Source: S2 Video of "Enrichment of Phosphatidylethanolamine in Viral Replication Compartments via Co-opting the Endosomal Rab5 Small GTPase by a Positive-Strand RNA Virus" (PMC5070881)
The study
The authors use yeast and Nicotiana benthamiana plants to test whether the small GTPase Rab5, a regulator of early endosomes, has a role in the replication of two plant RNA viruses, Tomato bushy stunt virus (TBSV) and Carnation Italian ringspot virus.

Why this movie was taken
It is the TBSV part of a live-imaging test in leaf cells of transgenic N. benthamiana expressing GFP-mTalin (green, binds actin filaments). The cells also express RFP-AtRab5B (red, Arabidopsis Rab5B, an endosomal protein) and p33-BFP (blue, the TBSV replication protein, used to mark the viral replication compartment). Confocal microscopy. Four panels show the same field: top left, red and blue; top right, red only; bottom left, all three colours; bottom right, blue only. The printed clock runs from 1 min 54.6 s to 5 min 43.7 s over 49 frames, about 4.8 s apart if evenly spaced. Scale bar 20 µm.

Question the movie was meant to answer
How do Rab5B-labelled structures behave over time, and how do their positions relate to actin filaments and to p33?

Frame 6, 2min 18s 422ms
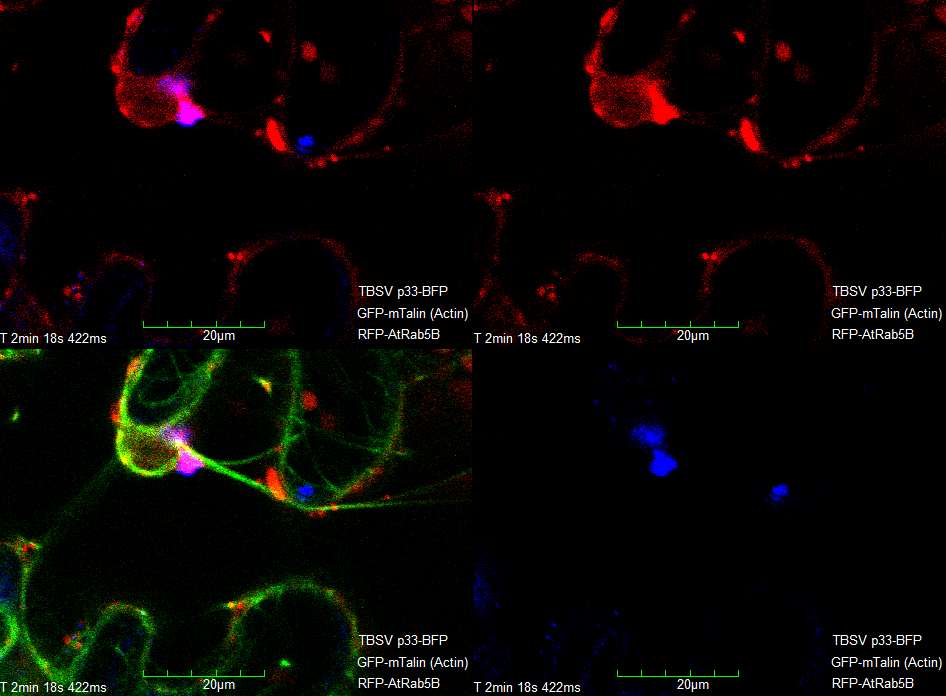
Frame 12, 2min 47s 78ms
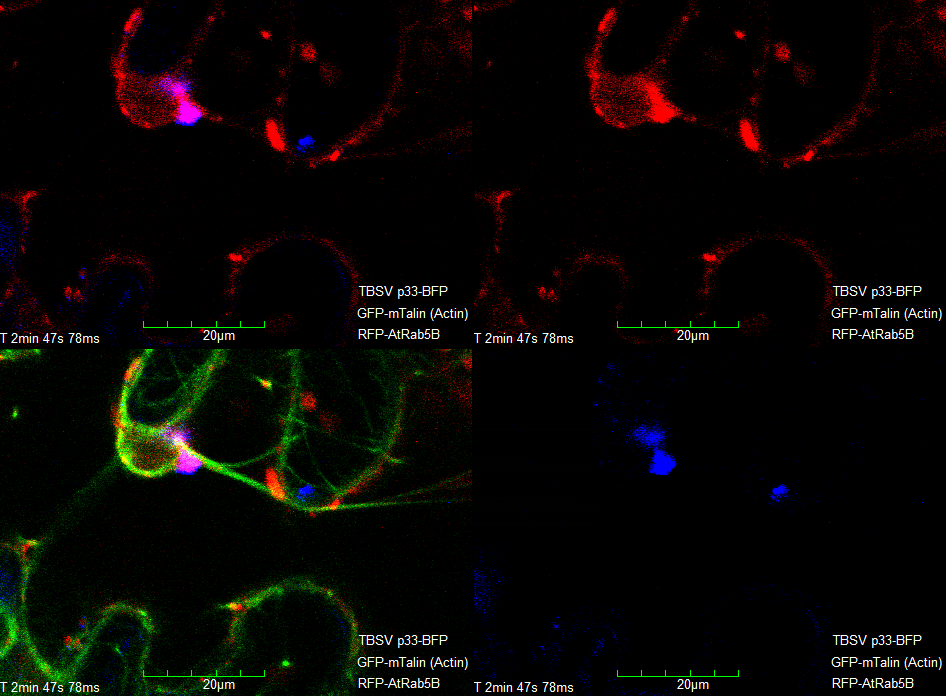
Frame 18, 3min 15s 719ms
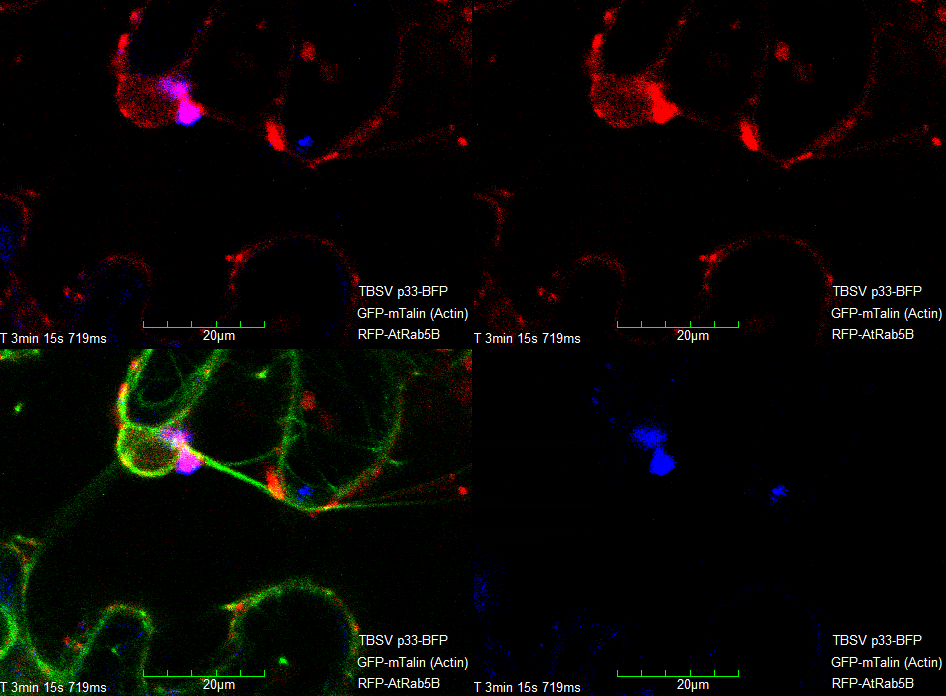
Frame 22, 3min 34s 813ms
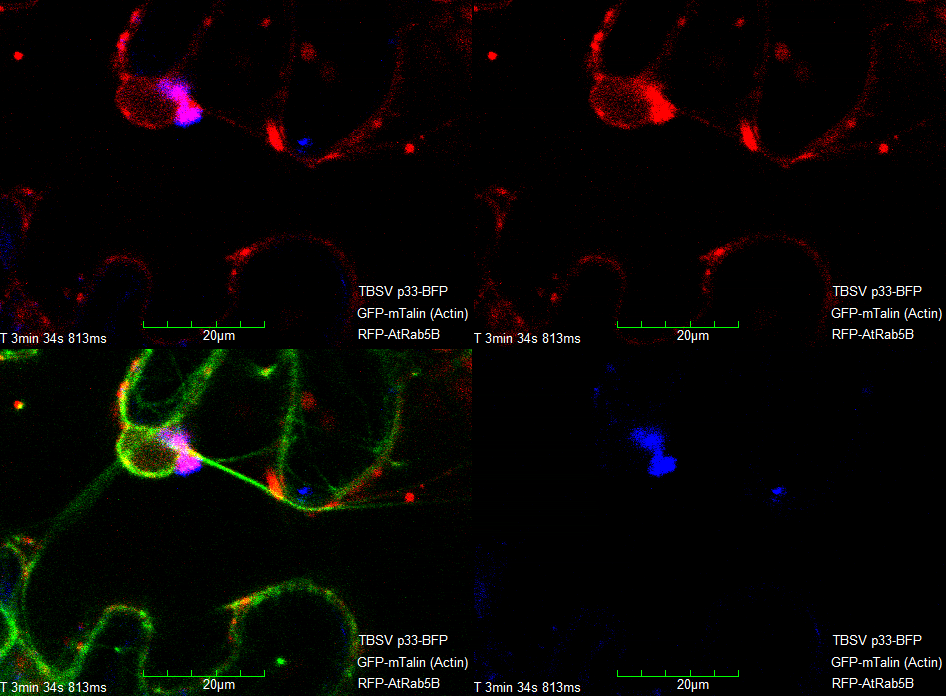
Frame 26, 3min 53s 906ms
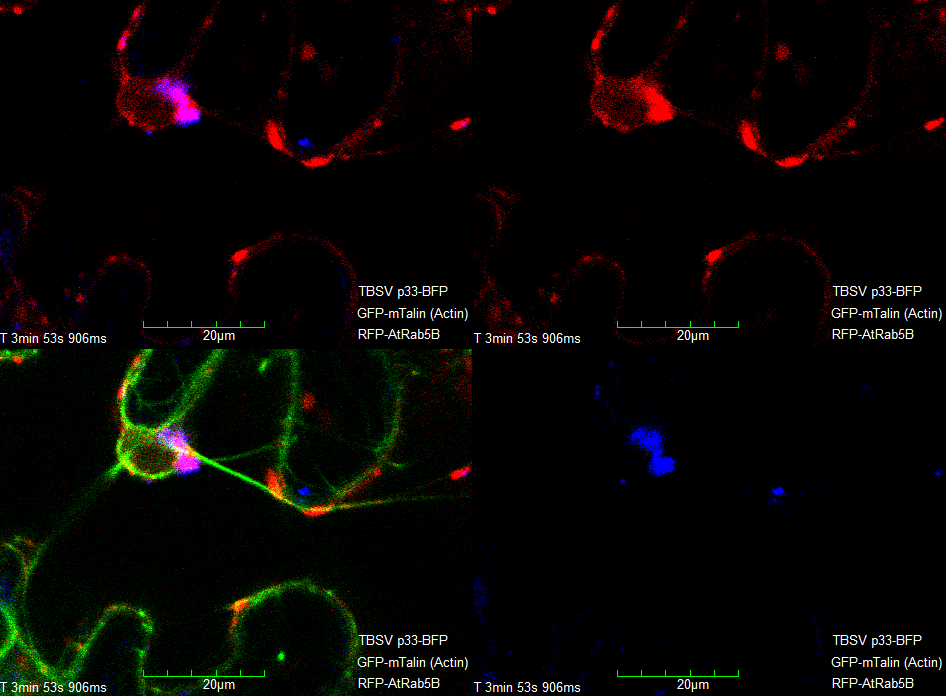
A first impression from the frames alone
The bend holds arriving Rab5B membrane for minutes, then releases much of it within about half a minute. Puncta arrive one after another and brake at the bend, building a patch. Most of that patch then leaves along the cable toward the nucleus side in about frames 39-44, soon after a p33-bearing body has settled into it. Simple streaming would carry bodies past a bend. Holding followed by a largely one-way release suggests a reversible capture or sorting site, possibly dependent on load or on p33. Only one release is seen, and a few Rab5B puncta were already on the cable earlier, so any trigger is a guess.

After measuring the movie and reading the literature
Rab5 membrane slows, then leaves a bend
In one leaf cell making a viral replication protein, large packets of endosomal (Rab5) membrane ran in along an actin cable, slowed at least tenfold at a bend for about a minute, then ran on to the viral compartment; this was seen once, and similar slow-then-fast motion occurs on unbent cable in a second movie.

What is missing comes first. No movie lacks the viral protein, there are no z-stacks or motor tests, and only one bend with one emptying was recorded. The one available check of whether bends are special went partly against that idea.

The core event is real, 1 of 1. Large Rab5B packets arrive along a distal actin strand, one carrying p33. The p33 body comes in at about 1.5 um/s, slows to about 0.09 um/s at the bend in frames 30-38, and leaves at about 1.2 um/s toward the replication compartment. Bright red area at the bend falls from 263 px at frame 38 to 16 px at frame 43.

The first description needs correcting. Puncta in frames 6-23 do not build a patch; the bend signal drifts down. The patch forms in two jumps when large packets arrive. Residence is roughly 57-80 s, and the patch creeps all the while. Two packets then leave: the first, at frame 41, has no p33 clearly above noise, and the second, at frame 44, carries it. Since p33 arrived last, this looks like passage in series more than release by a p33 signal. Packets merge in a partly saturated patch, so their order rests on the p33 body.

An imaging change sits close to the release. Between frames 36 and 37 diffuse red rises by 44%, while green and blue do not step. It brightens later red signal but cannot make the motion seen in blue.

Is the bend special? In S3, on unbent cable, one body creeps for about six frames and then accelerates; another brakes sharply, and bodies pause and reverse. They are smaller and linked by position only. In S1, one junction holds three to four times the Rab5B area of straight strands and empties and refills, which favours a junction effect; a second kink is not enriched, and outward movement was not traced.

Fig 6E is this same departure, frames 40-45, presented as recruitment along actin. Figs 2 and 7 show still co-localization and a model without a pause. The slow minute before departure is unreported in the text, legends and figures checked. The nearest paper opened reports Rab5-family organelles running and pausing on actin in this tissue.

What remains new is small: one example of large packets slowing and leaving in series at a bend, with a p33 speck staying to the end. Cause, load dependence and any role of p33 are untested.

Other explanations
1. Bend-specific reversible capture/sorting site (the reader's idea), about 15%. For: slowing at one place; a p33 speck stays; S1 junction enriched over straight strands. Against: patch creeps; earlier small puncta did not accumulate; S3 slowing away from a bend; second S1 kink not enriched.
2. Release triggered by p33 arrival, about 4%. For: order of events. Against: 9-12 frames (about 40-57 s) between p33 arrival and departure, n=1; the first packet out has no clear p33.
3. Roadblock by the resident Rab5B mass (x 262-290) as sole cause, about 12%. For: creep ends at its edge (s about 100), then bodies accelerate. Against: small puncta appear on both sides in frames 5-15 without piling up, though no single punctum was tracked across.
4. Focus or brightness artefact as cause of the whole event, under 4%. Red step at frame 37 is real, but green and blue do not step, and the p33 body is followed in the unchanged blue channel.
5. Uninterrupted streaming past the bend: excluded for the p33 body and the large red patch; not excluded for small puncta.

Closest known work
NEAREST OPENED: PMC3871812 (passages). An ARA6-type Rab5 homologue, CaARA6-GFP, labels organelles in N. benthamiana epidermis that run at 3.4 um/s interrupted by oscillating motion, actin-dependent. Same: stop-and-go of Rab5-family organelles in this tissue. Differs: no virus, no bend, no packets passing in series.
PMC5070881 (opened, source): same event, departure only.
PMC4749184 (passages): large p33/p36 compartments form where actin cables intersect; no cargo slowing in the passages read.
PMC13680970 (passages): N. benthamiana epidermal organelles alternate runs and pauses; anchoring lengthens pauses.
PMC3953408 (passages): mitochondria turn around on circular actin bundles; geometry affects cargo, but by reversal.
PMC13012880 (opened; no match for pause or junction words).
PMC8260003 (not opened; abstract only): TBSV uses actin for host-factor delivery.
LEFT AS NEW: one example of large Rab5B packets, one with p33, slowing and leaving in series at a cable bend, with a p33 speck left behind.

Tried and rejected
Drift: green registration at most 1.3 px. Splices: green frame-to-frame correlation 0.976-0.991, no break. Focal loss: rejected for the p33 body by in-plane tracking. Brightness step at frame 37: found, red only. Gradual build-up in frames 6-23: rejected. S1 junction as a replicate: area goes 472 (frame 51), 156 (55), 74 (62), 477 (69), so it does empty and refill, but it was not tracked outward, and relative fluctuation is larger on two straight strands (CV 0.81, 0.91) and another kink (0.83) than at the junction (0.37). My earlier draft grouped that kink with straight strands and omitted the junction's higher mean; both are corrected. Automatic segmentation of departing bodies found only frame 44 cleanly; fixed-corridor red and blue sums recovered both departures. Red patch limits in x from a check after frame 36 include diffuse rim signal raised by the brightness step and were not used.

